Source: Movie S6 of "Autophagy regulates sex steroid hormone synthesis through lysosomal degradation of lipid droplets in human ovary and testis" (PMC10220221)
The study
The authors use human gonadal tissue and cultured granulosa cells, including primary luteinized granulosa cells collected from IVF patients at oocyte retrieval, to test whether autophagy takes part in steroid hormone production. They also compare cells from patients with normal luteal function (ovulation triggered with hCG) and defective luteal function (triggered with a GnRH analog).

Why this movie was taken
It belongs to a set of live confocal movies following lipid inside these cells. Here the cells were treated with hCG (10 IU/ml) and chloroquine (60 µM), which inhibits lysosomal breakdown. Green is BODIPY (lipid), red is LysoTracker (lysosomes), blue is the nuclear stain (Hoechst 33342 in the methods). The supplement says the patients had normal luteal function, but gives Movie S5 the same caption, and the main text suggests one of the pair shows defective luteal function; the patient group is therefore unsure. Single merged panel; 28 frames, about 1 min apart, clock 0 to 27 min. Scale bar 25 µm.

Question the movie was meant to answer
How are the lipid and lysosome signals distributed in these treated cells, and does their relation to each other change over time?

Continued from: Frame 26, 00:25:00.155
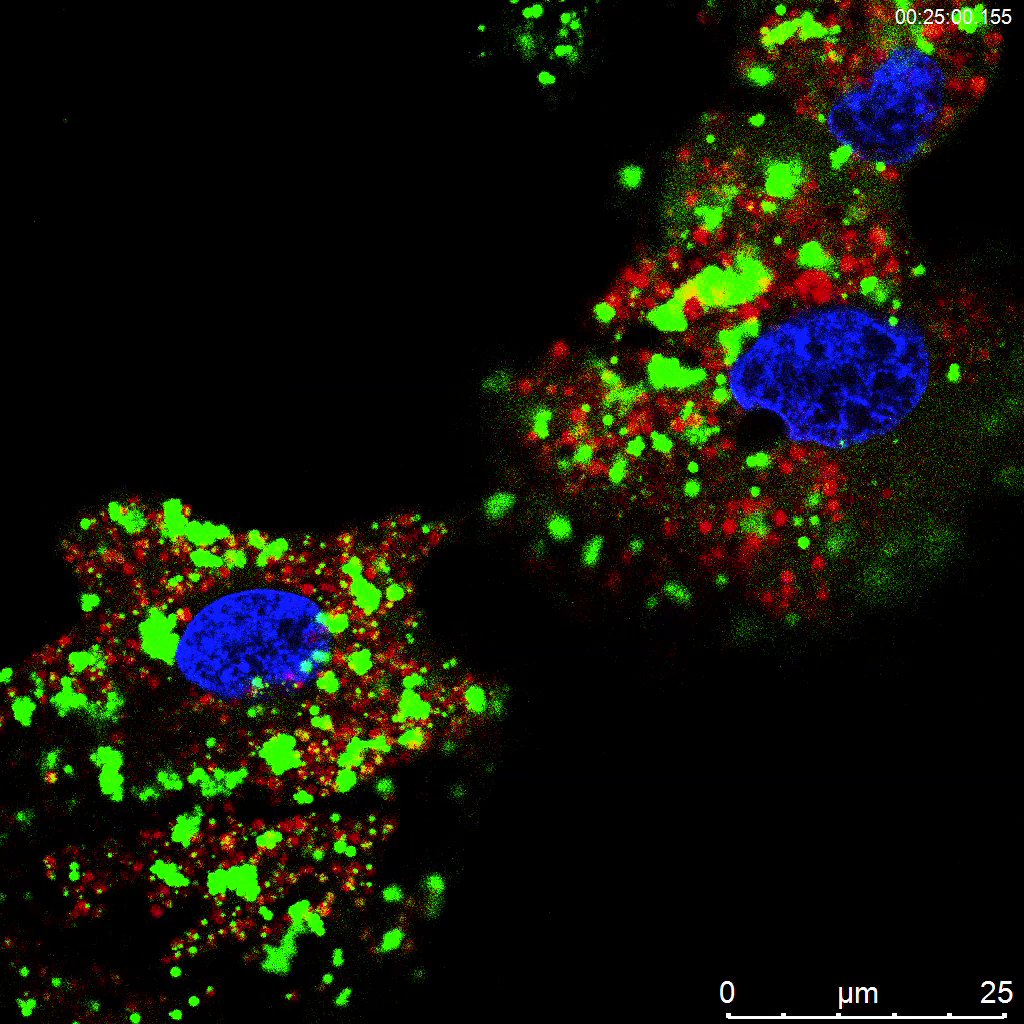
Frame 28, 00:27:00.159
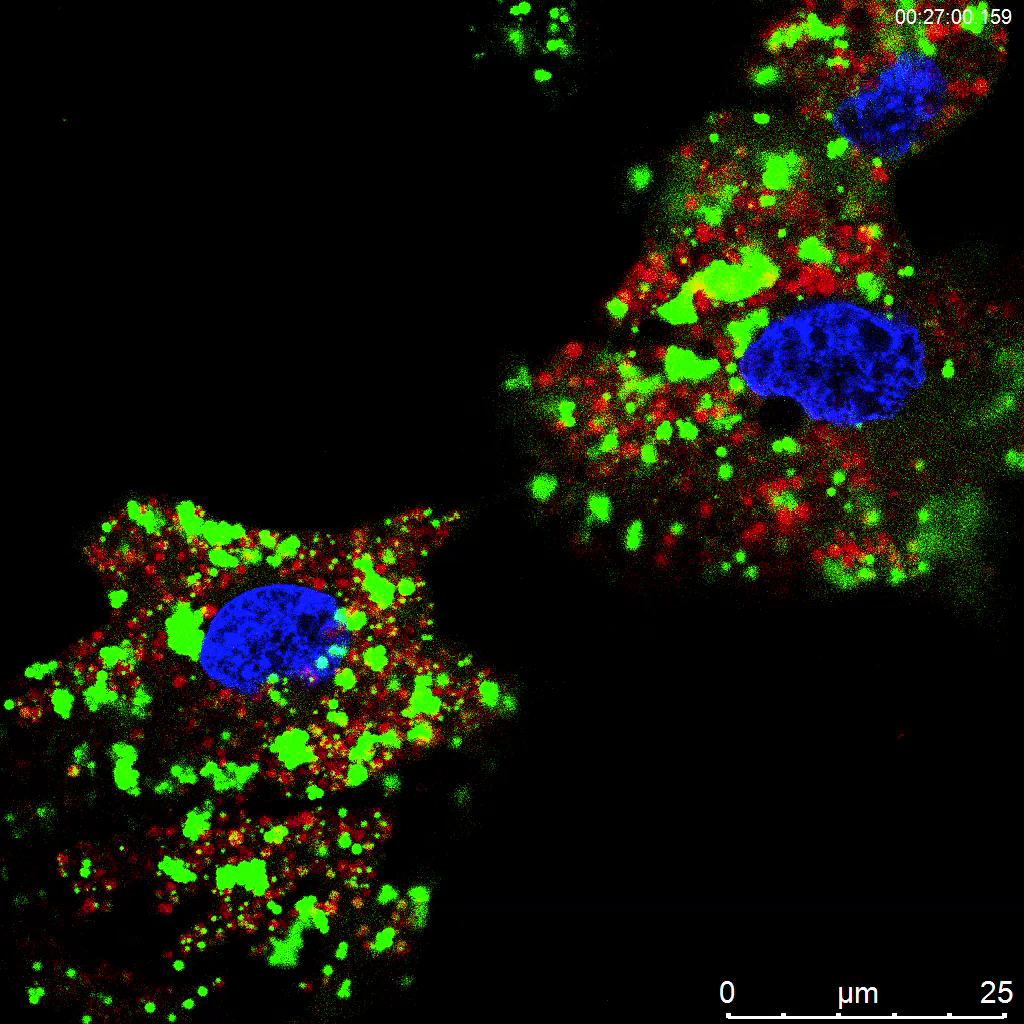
The larger-nucleus cell pulls its margin facing the neighbour inward faster: lipid droplets there travel about 4 µm, mostly in the last minute, while the nucleus shifts just over 1 µm. The neighbour's far side now draws in faster too, carrying lipid up to 3.5 µm while its leading corner gains only about 1–1.5 µm. A faint thread at that corner may link the cells, and traction, release of rear adhesions or active contraction could each contribute. The second nucleus has nearly stopped.

The rounded lysosome body becomes an irregular group, which favours clustered lysosomes over one swollen compartment, although the optical section may have changed. The unstained compartment stays in the nuclear notch and moves with it.

Large lipid clusters persist beside lysosomes, and the neighbour keeps about the same number of dual-signal puncta. BODIPY rises further in both cells as they draw in, so more lysosomes look dual-labelled in the larger-nucleus cell, but the cytoplasm just beside them gains as much and selective loading is not shown. Over 27 minutes, cell movement rearranges these stores without clear net clearance. This is compatible with blocked lipophagy, but slow normal turnover would look the same without an untreated control filmed alike.

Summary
Luteinized granulosa cells store cholesterol esters in lipid droplets. hCG signalling promotes cholesterol release for progesterone synthesis through cytosolic lipases and lipophagy, whose lysosomal step chloroquine should impair. From 0 to 4 minutes the lysosomes gained LysoTracker signal, then largely levelled off by 8. Some acidity therefore remained, but untreated cells in Movie S1 also brighten early, so dye loading could explain the rise. The largest lipid stores persisted throughout. One cluster beside the larger nucleus grew in section until 8 minutes and broke up at 9–12; few new droplets replaced it, so it probably mostly left the optical plane. A compact lysosome patch looked like a rounded body with a dim centre by 15–16 minutes and an irregular group by 27, which favours clustering over one swollen compartment.

From about 17 minutes the larger-nucleus cell drew in its cytoplasm, and a second nucleus, probably that of another cell, returned to the field. The margin facing the neighbour retracted slowly from then and faster after 22. The neighbour drifted nearly 3 µm away over the first 16 minutes, opened a cleft in its cytoplasm by about 22, and then moved back toward the larger-nucleus cell while drawing in its far side. The stores moved with the cytoplasm, and BODIPY rose in both cells from about 19–20 minutes.

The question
The movie answers partly. Distribution is clear: the larger-nucleus cell keeps rounded lysosomes mostly beside large lipid clusters, with BODIPY in them hardly more often than at nearby positions. In the neighbour 30–45% of fine lysosomes carry BODIPY, about twice the nearby level. The number of these puncta stays near 100–130 throughout; the early LysoTracker rise only makes them brighter. Overlap on the largest cluster grows from 0 to 8 minutes, holds to 12, falls by 19 and partly returns by 24, as the optical section changes. The late BODIPY rise affects cytoplasm and lysosomes alike, so it is not selective transfer into lysosomes. In Movie S5, with the same caption, BODIPY overlap with lysosomes rises from about a third to nearly nine tenths, but the surrounding signal rises too. Single sections cannot separate lipid inside lysosomes from contact or overlap in depth. Related work from this group reports that chloroquine with hCG increases overlap of droplet and lysosome proteins (PMC12005428); this movie shows overlap in one cell but no clear increase. Blocked lipophagy cannot be distinguished from slow turnover without matched controls, and the patient group remains unsure.

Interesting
The two main cells keep different lysosome sizes and lipid overlap under the same treatment. They could differ in luteinization, chloroquine uptake or lipophagy. The difference is clear, its cause is not. Volumetric imaging of many cells with LAMP1, LC3 and a steroidogenic marker such as StAR, with and without chloroquine, would test this.

The cells contract late, around 17–27 minutes, carrying lipid with them. LH signalling can rearrange granulosa-cell actin through cofilin (PMC8470545), but drug stress, phototoxicity or lost adhesion fit too. Retraction is well supported, its trigger is unknown. Actin imaging, ROCK or myosin inhibition, and vehicle and reduced-light controls would separate these.

A compartment lacking BODIPY and LysoTracker lies beside the larger nucleus from the start, flattened at first and round in a nuclear notch by 22–27 minutes. It may be a de-acidified, chloroquine-swollen lysosome pressing on the nucleus. Confidence is low for its identity and moderate for the notch. LAMP1 with a fluid-phase tracer, z-stacks and chloroquine washout would test it.

